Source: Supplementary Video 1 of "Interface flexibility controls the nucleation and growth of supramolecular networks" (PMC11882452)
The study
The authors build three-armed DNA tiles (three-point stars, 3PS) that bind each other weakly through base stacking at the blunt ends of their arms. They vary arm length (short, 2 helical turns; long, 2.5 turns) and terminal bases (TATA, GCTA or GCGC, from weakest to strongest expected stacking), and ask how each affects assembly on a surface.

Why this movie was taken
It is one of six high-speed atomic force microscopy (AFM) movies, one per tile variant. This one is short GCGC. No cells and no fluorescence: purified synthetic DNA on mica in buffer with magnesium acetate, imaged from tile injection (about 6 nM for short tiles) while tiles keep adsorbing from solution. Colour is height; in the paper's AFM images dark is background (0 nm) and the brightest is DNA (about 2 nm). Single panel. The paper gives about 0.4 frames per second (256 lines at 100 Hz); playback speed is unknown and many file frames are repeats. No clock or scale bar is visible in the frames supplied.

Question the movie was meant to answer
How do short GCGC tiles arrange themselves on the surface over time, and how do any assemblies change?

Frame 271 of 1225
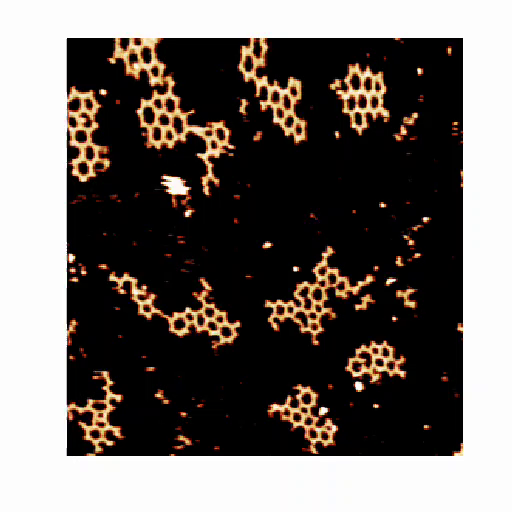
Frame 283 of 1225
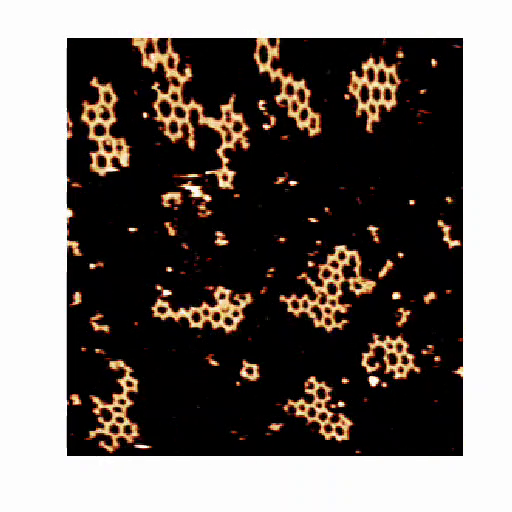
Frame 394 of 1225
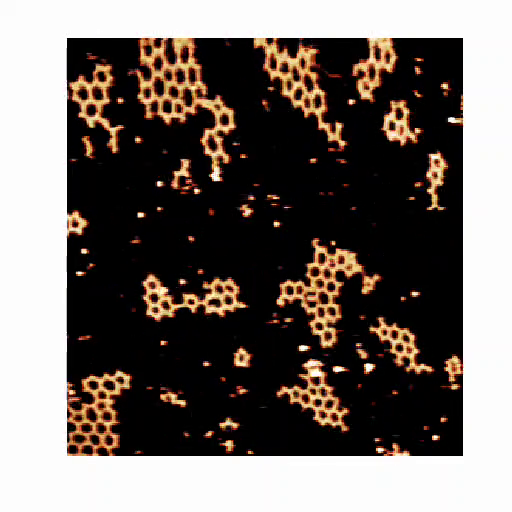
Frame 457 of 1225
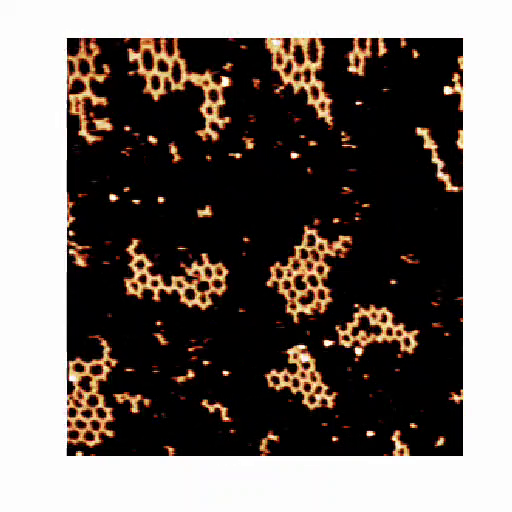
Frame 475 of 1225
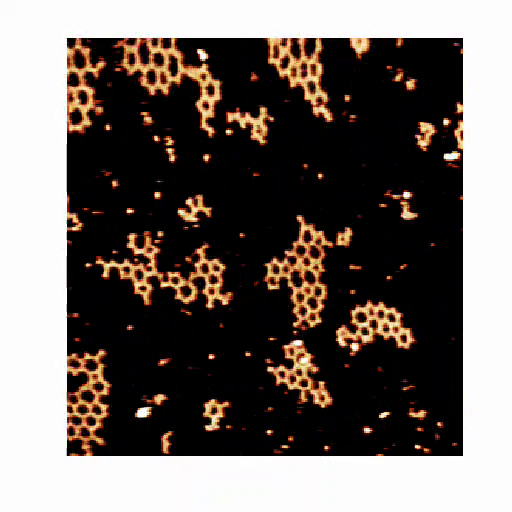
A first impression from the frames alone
A solid bar-like link that outlives the lattice on both sides. The link appears as a short, thick, pore-free, nearly horizontal bar at the same corner of the patch in nearly every sampled view from 271 to about 967. The tethered cluster repeatedly loses and regains rings, and the patch remodels. The notes say narrow links are short-lived and contact width decides survival, so this bar is an exception. It is wider than one arm but holds no ring. It may be two side-by-side helices, tiles stacked in an off-design geometry, or a misassembled tile acting as a strong joint (inference).

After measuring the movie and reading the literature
A built-in defect holds a lattice link together
One thick, pore-free, wedge-shaped DNA piece was already part of a small cluster before its tip joined a larger DNA patch, and it then joined the two in all 119 measured scans while nearby rings kept opening and closing; what it is made of is not known.

Two limits come first. There is one such object (one movie of four examined), and it was not passed through the same survival tracker as the ordinary links, so how exceptional its lifetime is stays partly untested.

Short three-armed DNA tiles stack weakly at their arm tips and build a honeycomb that keeps opening and closing rings. The first reader noticed one link that looked different. It is real. In 119 registered scans (331-685) it joined the patch to its side cluster in 119, and its core was pore-free in 115, while the small pore touching it was resolved closed in 108. Blur that fills a ring should have filled that pore too.

The link is a wedge. One ordinary arm at its tip meets the patch; it thickens to at most 1.7 times an ordinary edge, allowing for scan stretch, and ends at a tiny, probably four-sided, ring. Its height colour is close to that of tile centres.

Tracing it backwards changes the story. The wedge and small ring were already on the side cluster at 136-142, 160-172 and 196-211, free-ended and in different orientations. The tip touched the patch at 214-220, let go at 223-232, and rejoined at 235. So this is not a bridge that hardened between two lattices; it is a unit that existed first and docked by an ordinary arm. By eye it stayed to about 790, was unclear at the image edge until a stage jump, and was present again from 832 to about 1018, with later views at 1039 and 1117.

Is its survival exceptional? Only partly. Of 184 narrow bridges followed automatically, 12 were followed for at least 120 scans and 2 for at least 200, the longest 256; the wedge's roughly 260 is at that extreme, not beyond it. The patch edge beside it was almost as constant (0.97), and a loop closed round it from about 940. A search for thick solid regions found it longest-lived here and no convincing counterpart in 3 other movies, which were sampled more sparsely; short TATA had some brief solid lumps.

Its make-up is inference. Two tiles joined by two arms each would fit. So would a misfolded or incomplete-tile complex; purified short GCGC shows faint incomplete-tile bands. Side-by-side packing is documented only under overcrowding.

What I read of the paper counts polygon defects and does not mention such a unit. Closed dimers and misaligned stacking bonds are known for blunt-ended DNA origami on mica. What remains new is one persistent defect followed through docking and remodelling: a new case of a known kind.

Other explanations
1. Ordinary ring or edge blurred by scan stretch (about 0.1). Against: core solid in 115/119 scans while an adjoining small pore resolved in 108/119; shape kept through rotation. For: slow-scan stretch does thicken horizontal edges, and 4 scans showed dark core pixels.
2. Arms side by side without end stacking (about 0.15). For: Supplementary Fig. 4b shows dense packing with some blunt-end contacts lost. Against: that is at excessive concentration; here the surface is sparse.
3. Contaminant or a partly second-layer tile (about 0.1). For: it looked brighter in 139 and 163, and the bar's colour is slightly above the vertices. Against: tall debris appears saturated white elsewhere. A DNA-height contaminant is not excluded.
4. Survival by chance or surface pinning (about 0.15, overlaps the others). For: n=1, the longest ordinary bridge lasted 256 scans, and after docking it moved with the patch's drift. Against: it rotated and moved before 214 without losing shape.

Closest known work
Nearest opened: PMC5312864 (by passages). Two-armed DNA origami blocks joined by blunt-end stacking on mica form rings of 3-6 and also 'closed dimers', plus mismatched and dislocated stacking bonds named as kinetic barriers. Same: a doubly joined two-block unit and off-register bonds as traps. What is left as new: following one solid unit from before docking through hundreds of scans inside a remodelling three-armed-tile lattice; that it is such a dimer is not shown.
PMC11882452 (source, opened in part): polygon defects, incomplete-tile gel bands, overcrowded packing; no solid link found.
PMC12058615 and PMC9268156 (abstracts only): high-speed AFM of DNA origami lattices; abstracts do not mention such a unit.
PMC10667507 (abstract only): T-shaped tiles with designed rings.

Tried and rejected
Repeated frames and single-direction stretch as the sole cause. A first bridge-survival script and a first thick-region search returned nothing, probably because of run time, and were rewritten. The first thick-region threshold caught ordinary vertices and was raised. Bar template tracking drifted off target after the 829-832 jump; fixed crops were used there. The claim that narrow links are uniformly short-lived came out against the first reader. NOT RUN: the same survival tracker on the bar itself, calibrated height, tile count, long GCTA and long TATA movies, the Zenodo source data.

